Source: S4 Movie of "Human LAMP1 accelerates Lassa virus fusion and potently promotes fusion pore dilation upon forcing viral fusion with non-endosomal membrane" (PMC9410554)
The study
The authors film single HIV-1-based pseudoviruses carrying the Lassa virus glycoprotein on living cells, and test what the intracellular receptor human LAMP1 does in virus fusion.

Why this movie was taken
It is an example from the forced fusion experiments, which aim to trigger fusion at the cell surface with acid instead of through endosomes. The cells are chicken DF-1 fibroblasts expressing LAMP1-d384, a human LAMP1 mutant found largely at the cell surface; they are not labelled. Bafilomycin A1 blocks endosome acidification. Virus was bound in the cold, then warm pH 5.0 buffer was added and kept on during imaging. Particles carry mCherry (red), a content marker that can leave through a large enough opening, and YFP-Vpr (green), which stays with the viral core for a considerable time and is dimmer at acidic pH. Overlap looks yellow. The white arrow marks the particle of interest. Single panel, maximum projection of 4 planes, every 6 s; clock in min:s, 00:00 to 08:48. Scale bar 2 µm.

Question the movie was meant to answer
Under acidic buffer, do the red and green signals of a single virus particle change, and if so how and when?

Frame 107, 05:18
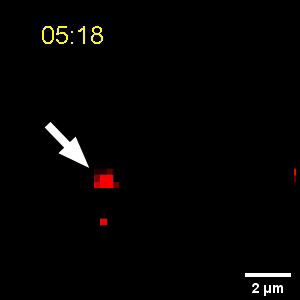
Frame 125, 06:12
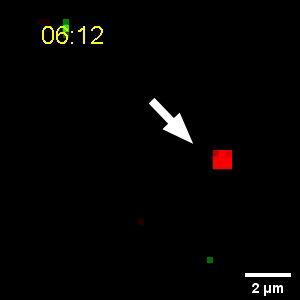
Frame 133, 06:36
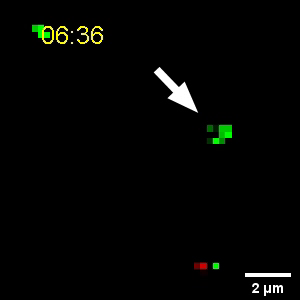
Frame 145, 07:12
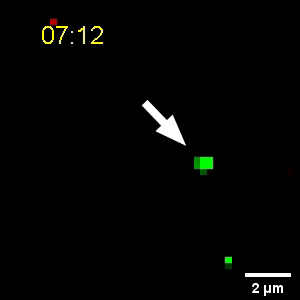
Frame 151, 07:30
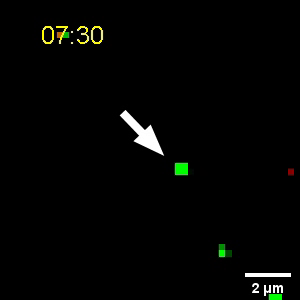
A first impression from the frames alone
Possible fast relocation of about 5 µm in the step just before fusion. Seen: strong mCherry lies beside a small mCherry spot up to 06:06 and is about 5 µm away at 06:12, while a faint spot remains near the old site. Content release with YFP-Vpr recovery follows by the next frame. Known: motor-driven vesicles can move at such speeds, about 0.8 µm/s. Inference: the virus may have been in a moving vesicle, possibly formed with the pH 5.0 buffer inside. Fusion would then have been internal even though bafilomycin was meant to force it to the surface. Surface sliding, or replacement by another virus, is not excluded, because no frame catches the move midway.

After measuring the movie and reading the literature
Virus jumps five micrometres just before fusing
In one of three films of acid-forced fusion, a virus particle appears about 5 micrometres away within 6 seconds and empties its contents by the next image; the authors already plot this jump and read such motion as travel inside the cell.

The jump is real as an image change, but it is one event and its middle was not filmed. The marked virus sits beside a small red spot until 06:06. At 06:12 a strong red spot lies 4.86 µm away, and only the small neighbour remains at the old site. That is 0.81 µm/s. The median earlier step is 0.18 µm, although the virus was already more mobile in the last minute and a half (about 0.5 µm, partly tracker error). At 06:18 red is gone and green has risen from 2 to 111 thousand display units within half a micrometre of the new site. Neighbours do not shift, so the field did not move.

Is it the same virus? The authors' own trace shows similar red brightness on both sides of the jump. The nearest rival, a second virus that left through the right edge about a minute earlier, never reached the 06:12 brightness in 49 measurements, and no sizeable red object was in the right half before the jump. Against this, that brightness is high even for the marked virus (2 of 61 images), the display is clipped, and red was glimpsed at the right edge at 05:18-05:24. I put identity at about 80%. Transport in a vesicle that trapped acid buffer is then the likeliest account, about 55% overall. It is untested: the cells carry no membrane, endosome or fluid marker. Surface movement or detachment and re-binding remain open.

The jump is no regular prelude to fusion. It occurs in 1 of 3 forced fusion movies; the other two peak near 0.11 and 0.22 µm/s. None of three endosomal movies shows a verified one, and the comparable S1 step follows release.

None of this is new. Fig 6B plots this movie, with the long straight segment and a 0.8 µm/s peak just before fusion at 6.3 min. The text says acid-exposed viruses can be engulfed by, and fuse with, endosomes equilibrated with outside acid, and that tracks reaching 0.8 µm/s fit endosomal transport better than viruses stuck at the surface. The rebuttal adds that endocytosis was not measured and endosomal fusion is not certain. The other forced fusion figures hold no tracks. What remains is a small caution: the highest plotted speed is one unsampled step. The searches found related work on fusion sites, and nothing that changes this verdict.

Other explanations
1) Swap with another virus (about 20%). For: no image midway; a second quenched virus left the right edge around 05:00 and red was glimpsed at the edge at 05:18-05:24, about 72 px (3 µm) from the 06:12 site; a virus outside the crop or imaged planes cannot be ruled out; 87 k is unusual for the marked virus (2 of 61). Against: the second virus never reached 87 k (0 of 49, maximum 48 k); no red object large enough to be counted was present in the right half from 05:00 to 06:06; it had less starting green (7 ± 4 k against 17 ± 11 k); and the marked virus would have to vanish in the same 6 s. 2) Surface sliding, movement along a protrusion, or detachment and re-binding (about 25%). For: surface fusion is the design, cells are unlabelled. Against: such a speed is unusual for a bound virus, and re-landing exactly at fusion would be a coincidence (both inference). 3) Field shift or splice (under 2%): neighbours stay, clock continuous. 4) The jump causes fusion: untestable at n = 1, and 2 of 2 other forced events fuse without it.

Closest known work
PMC9410554 (source, opened): same event, same speed, same endosomal reading. Left as new: only the caution that the top speed rests on one 6 s step with identity assumed. PMC10406333 (opened, word passages): single Lassa pseudovirus tracking with endosome and interior acidification; in the passages read, natural endosomal entry, nothing on forced fusion velocity. PMC4065388 (opened, word passages): avian retrovirus pseudoviruses fusing in Rab5/Rab7 vesicles, site set by kinetic competition; no forced fusion in the passages read. PMC10510587 and PMC4749635 (search openings only): HIV-1 fusion in pH-neutral vesicles versus the surface.

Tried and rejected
Field shift or splice: rejected. Swap with the second virus: tested by red brightness (0 of 49 measurements reach 87 k) and by a search of the right half before the jump; disfavoured, not excluded. Coupling of jump and fusion: 0 of 2 other forced movies. Automatic step comparison across six movies: a guide only, because slowed playback, skipped frames and neighbour switching create false steps; the paper's velocity plots were used instead. First script failed on an import.

